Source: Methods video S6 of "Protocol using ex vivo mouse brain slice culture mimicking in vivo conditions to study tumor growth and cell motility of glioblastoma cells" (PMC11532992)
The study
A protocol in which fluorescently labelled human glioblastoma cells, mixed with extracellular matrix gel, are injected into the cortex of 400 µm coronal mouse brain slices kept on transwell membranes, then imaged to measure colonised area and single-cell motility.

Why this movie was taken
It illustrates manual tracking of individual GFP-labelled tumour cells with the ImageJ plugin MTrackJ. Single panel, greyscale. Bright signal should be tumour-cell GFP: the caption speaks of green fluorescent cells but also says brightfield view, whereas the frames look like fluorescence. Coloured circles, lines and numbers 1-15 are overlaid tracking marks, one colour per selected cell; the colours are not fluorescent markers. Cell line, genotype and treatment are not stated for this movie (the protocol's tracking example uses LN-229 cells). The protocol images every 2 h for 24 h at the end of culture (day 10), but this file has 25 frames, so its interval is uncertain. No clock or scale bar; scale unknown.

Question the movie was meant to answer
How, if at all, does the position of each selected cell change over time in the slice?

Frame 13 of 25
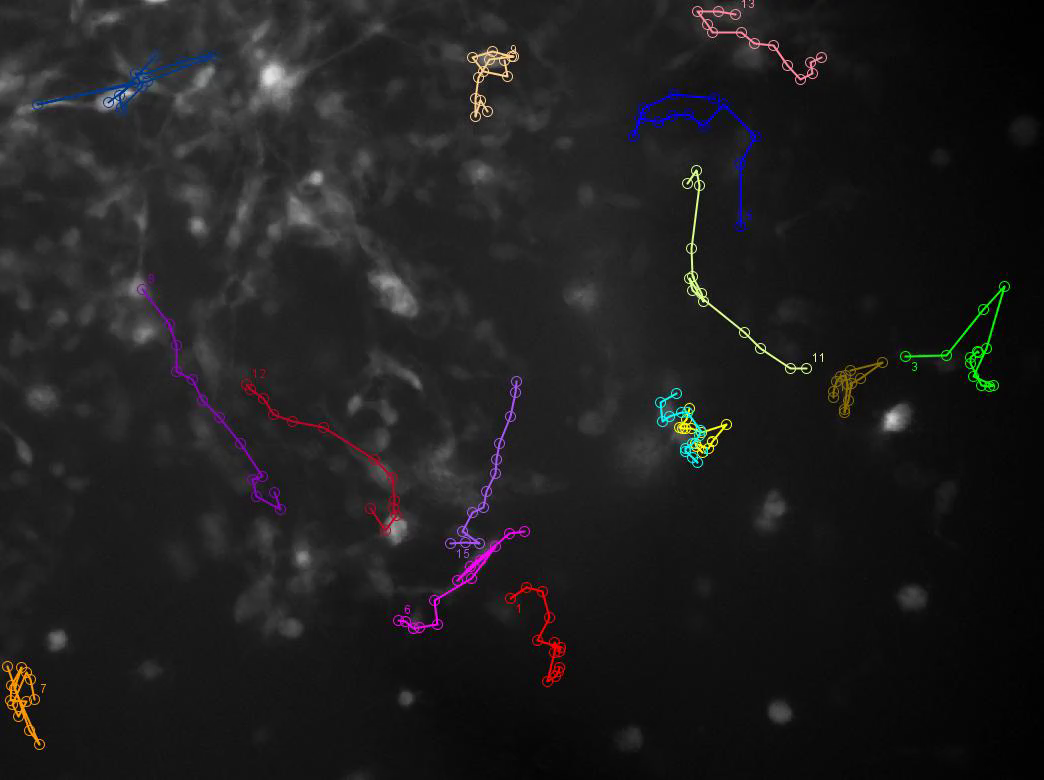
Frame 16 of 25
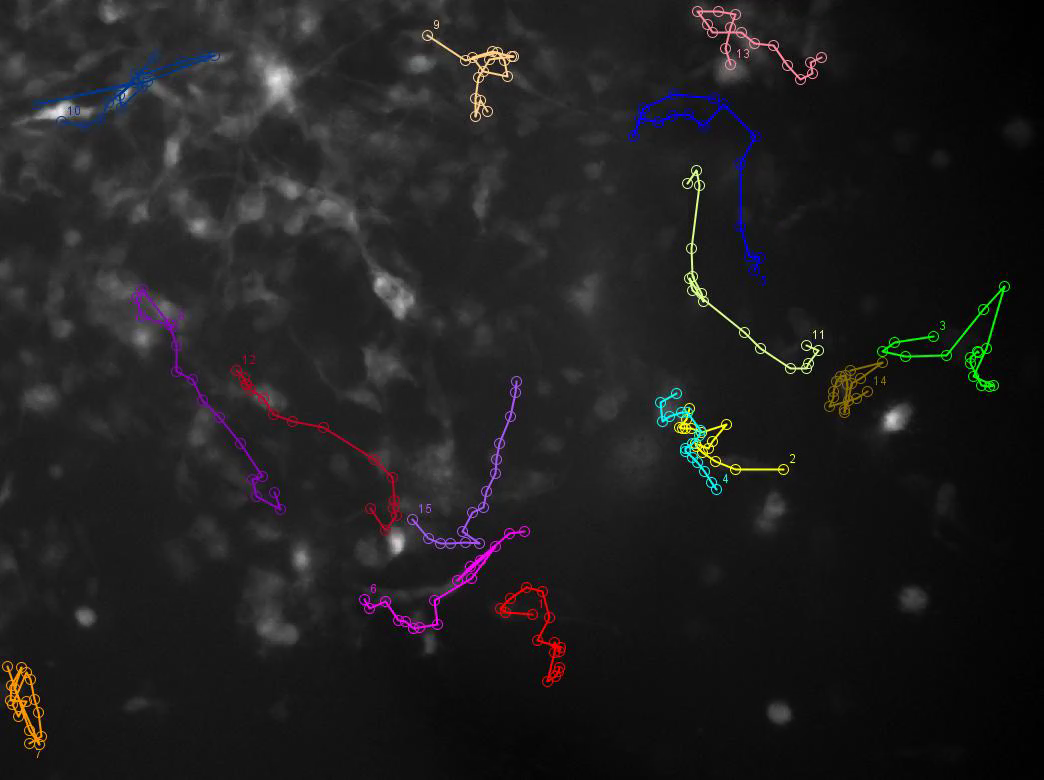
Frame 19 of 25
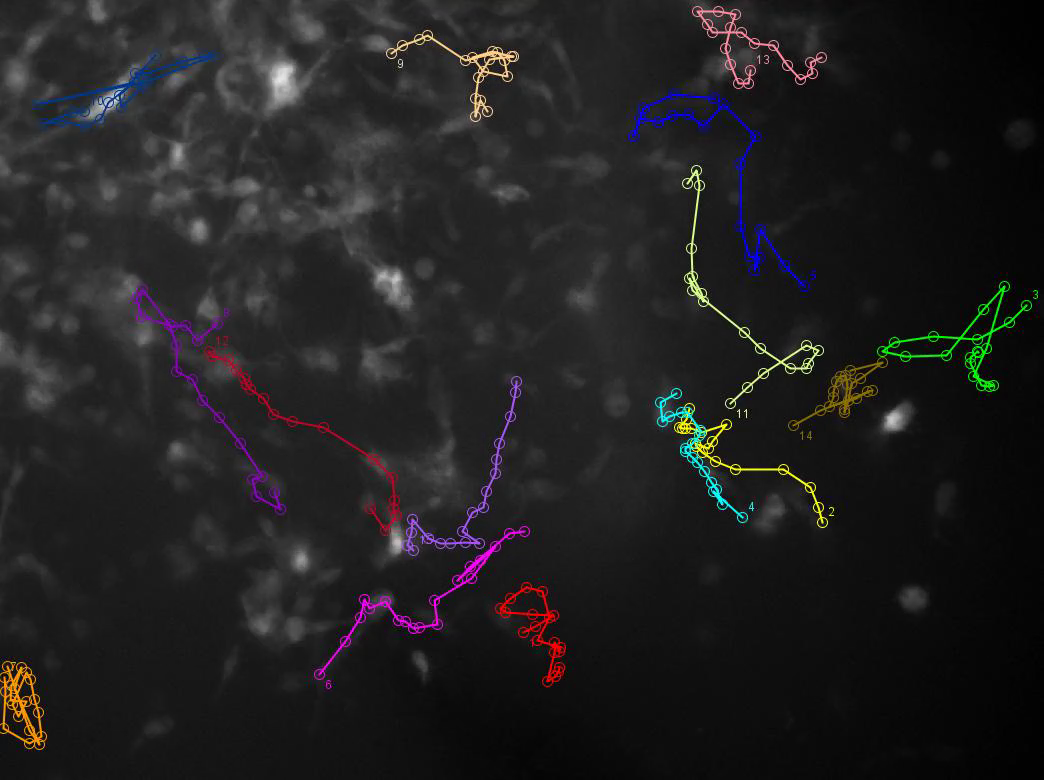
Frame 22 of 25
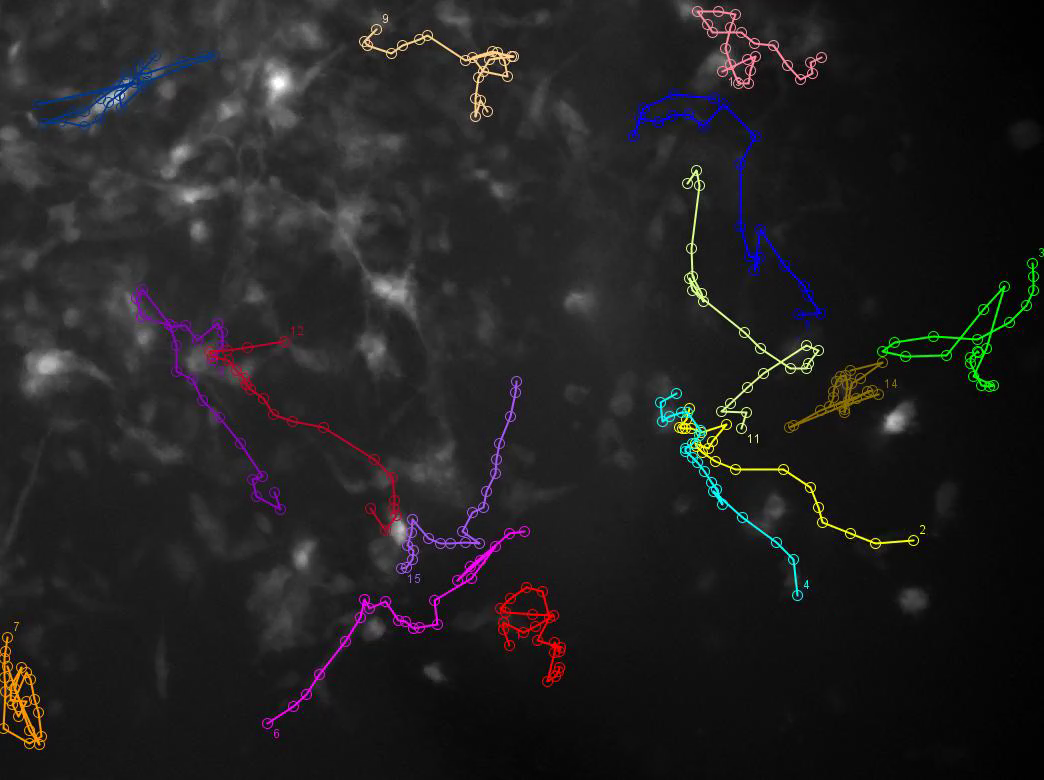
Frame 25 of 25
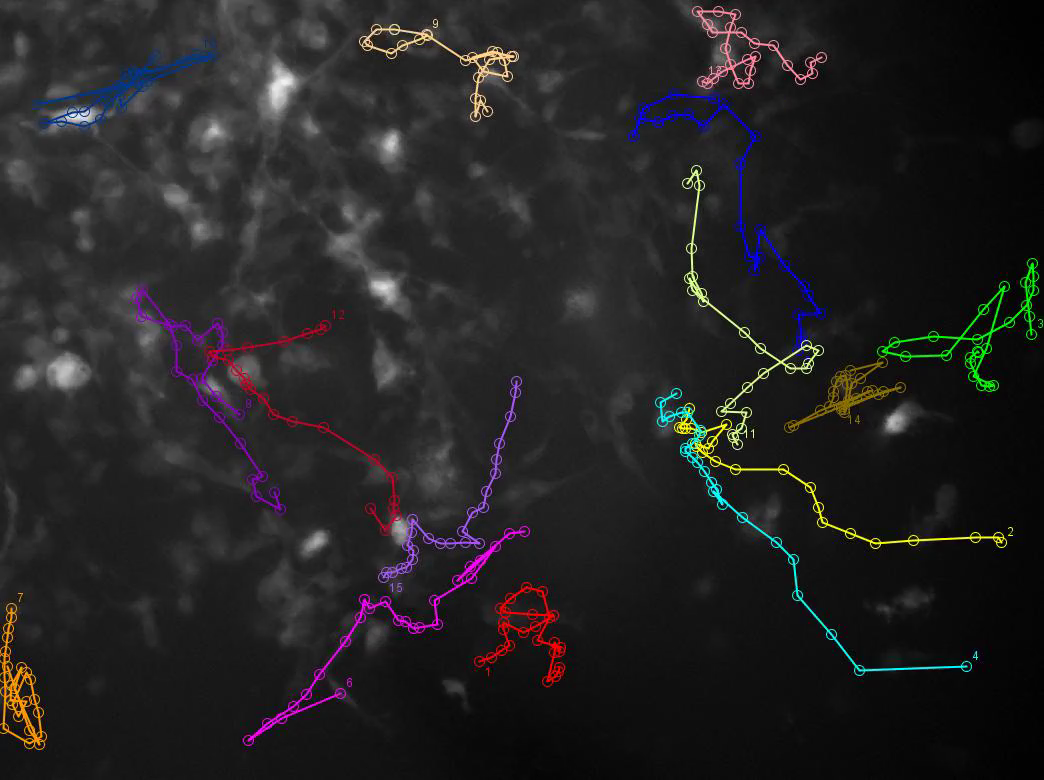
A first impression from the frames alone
Cord-tip cell shows dark internal holes, then closes up and becomes star-shaped. Seen: after the cord tip blunts, its end is a bright rounded body. In frames 16-18 this body contains one or more sharp dark holes (ring-like in 17, more than one hole in 18). By frames 19-20 the holes are no longer visible and the body is compact and spiky, and by frames 21-25 it is a multipolar bright cell that has not moved. The notes record only the blunting. Inference: large vacuoles from macropinocytosis, engulfment of an unlabelled host cell, or a few cells around a small lumen. Recovery of a compact, process-bearing shape argues against simple lytic death. A nucleus excluding GFP is less likely if GFP is untargeted, because that usually fills the nucleus, but the construct is not stated.

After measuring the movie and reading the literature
Dark hole opens and closes in tumour-cell clump
One clump of bright brain-tumour cells briefly shows a dark hole and then becomes compact and star-shaped; what the hole is cannot be tested in this movie, but in a more finely sampled movie of the same paper one similar bright body makes such holes as gaps between its lobes or arms.

What would settle this finding, depth and a membrane, nuclear or fluid marker, is absent, so the cause of the hole is untested. What follows is what can be seen, in one body of one movie.

At the free end of a cord of tumour cells, a bright body beside a dark gap holds a closed dark hole in frames 16-18. It lies 16-23 grey levels below the lowest part of its rim, is 9-14 px wide and is gone by frame 20. Two detectors pick it out, although the stricter one misses frame 16. It is not clipping, and no focus step was found. The body then becomes compact and extends processes while staying in place.

The description needs narrowing. Weaker dark spots come and go from frame 6. The second hole in frame 18 has no measured closed rim. The hole keeps a third to a half of the rim signal. A single cell is not established: two or more bodies overlap in frames 2-6, and the outline is longer than a compact cell. Steady area and total fluorescence argue against lysis but do not favour a vacuole over a gap.

Methods video S11 offers the best comparison. One very bright body there makes holes in three episodes. At frames 1-4 the hole opens into two separate bodies; at 7-10 lobes meet round a grey patch, form a ring and become solid; at 57-60 arms and a detached piece enclose a gap that reopens. In 3 of 3 the hole is bounded by separable lobes or arms. The body is star-shaped much later, about frames 79-97, so hole and star are not tightly linked there. No raised red signal lies in the frame 9 hole. Against a universal rule, another S11 cell keeps an elongated hole for twelve frames. S8 and S10 gave no hits, S9 two single-frame hits, and S5 is confounded by overlays.

I favour a closing gap between packed cells or cell arms (inference, about 60%). Wrapping of a dim neighbour, a macropinosome, an excluded nucleus and overlap in depth all remain open.

The source paper reports area and velocity, not holes or engulfment, and Figures 6-13 do not resolve this. The nearest paper opened describes drug-induced vacuoles in glioblastoma cells; entosis imaging is the other neighbour. What remains is a small descriptive case of known kinds of behaviour, of low interest.

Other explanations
1) Wrapping or engulfing a dim or unlabelled cell, about 15%. For: round hole about half a compact cell wide; hole level 61-71 close to dim neighbours at about 64; S11 lobes close round a grey patch. Against or missing: no inner cell or its fate seen in 1 of 1 main episode; in S11 frame 9 red in the hole is 40-44, about the local 34-46, so no red cell inside; dim sphere beside the body in frame 19 has a likely precursor outside it in 18 while the hole was present, so release is not shown. Unlabelled host cells are invisible here.
2) Large vacuole or macropinosome in one cell, about 12%. For: smooth, round, reversible, signal conserved. Against: single cell not established; S11 gaps open. No dextran, so untested.
3) Nucleus excluding the label, about 5%. For: plausible size; construct targeting not stated. Against: it disappears. I did not count dark nuclei in other cells.
4) Focus, overlap in depth without any real hole, compression, about 8%. Against: three consecutive frames, no clipping, no focus step. Widefield overlap in depth is not excluded.
Lytic death is disfavoured by steady signal.

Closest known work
Nearest opened: PMC6335761, drug-induced macropinosome vacuoles in glioblastoma cells, including a non-lethal vacuole-inducing analogue. Same: large holes in glioblastoma cells. Differs: drug-induced, cultured U251, phase contrast; here treatment unknown and a vacuole is not the favoured reading.
PMC5505699 (opened): live imaging of entosis in epithelial cells; most internalised cells die. Differs: here no inner cell is shown.
Not opened, abstract openings only: PMC9632905 (senescent tumour cells engulf), PMC6695441 (non-professional phagocytosis), PMC6503361 (glioma slice time-lapse).
Left as new: only the description of 1 reversible hole episode in a slice, with 3 comparable ones in S11; no new mechanism.

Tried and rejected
Release of hole content as the dim sphere in frame 19: likely precursor outside the body in 18. First radial profile slid off the cell; redone. Whole-frame count of enclosed minima rises with the drawn tracks; not used. S10 ring-detector hits are largely a nearly fixed spot near (85,684), likely dust. S5 screen hits are overlays. Claim that S11 shows one clean hole-then-star event: withdrawn, since holes recur at 57-58 and the star form comes about 20 frames later. Scale not recovered; 3.5 µm per pixel in Figure 11 belongs to other images.

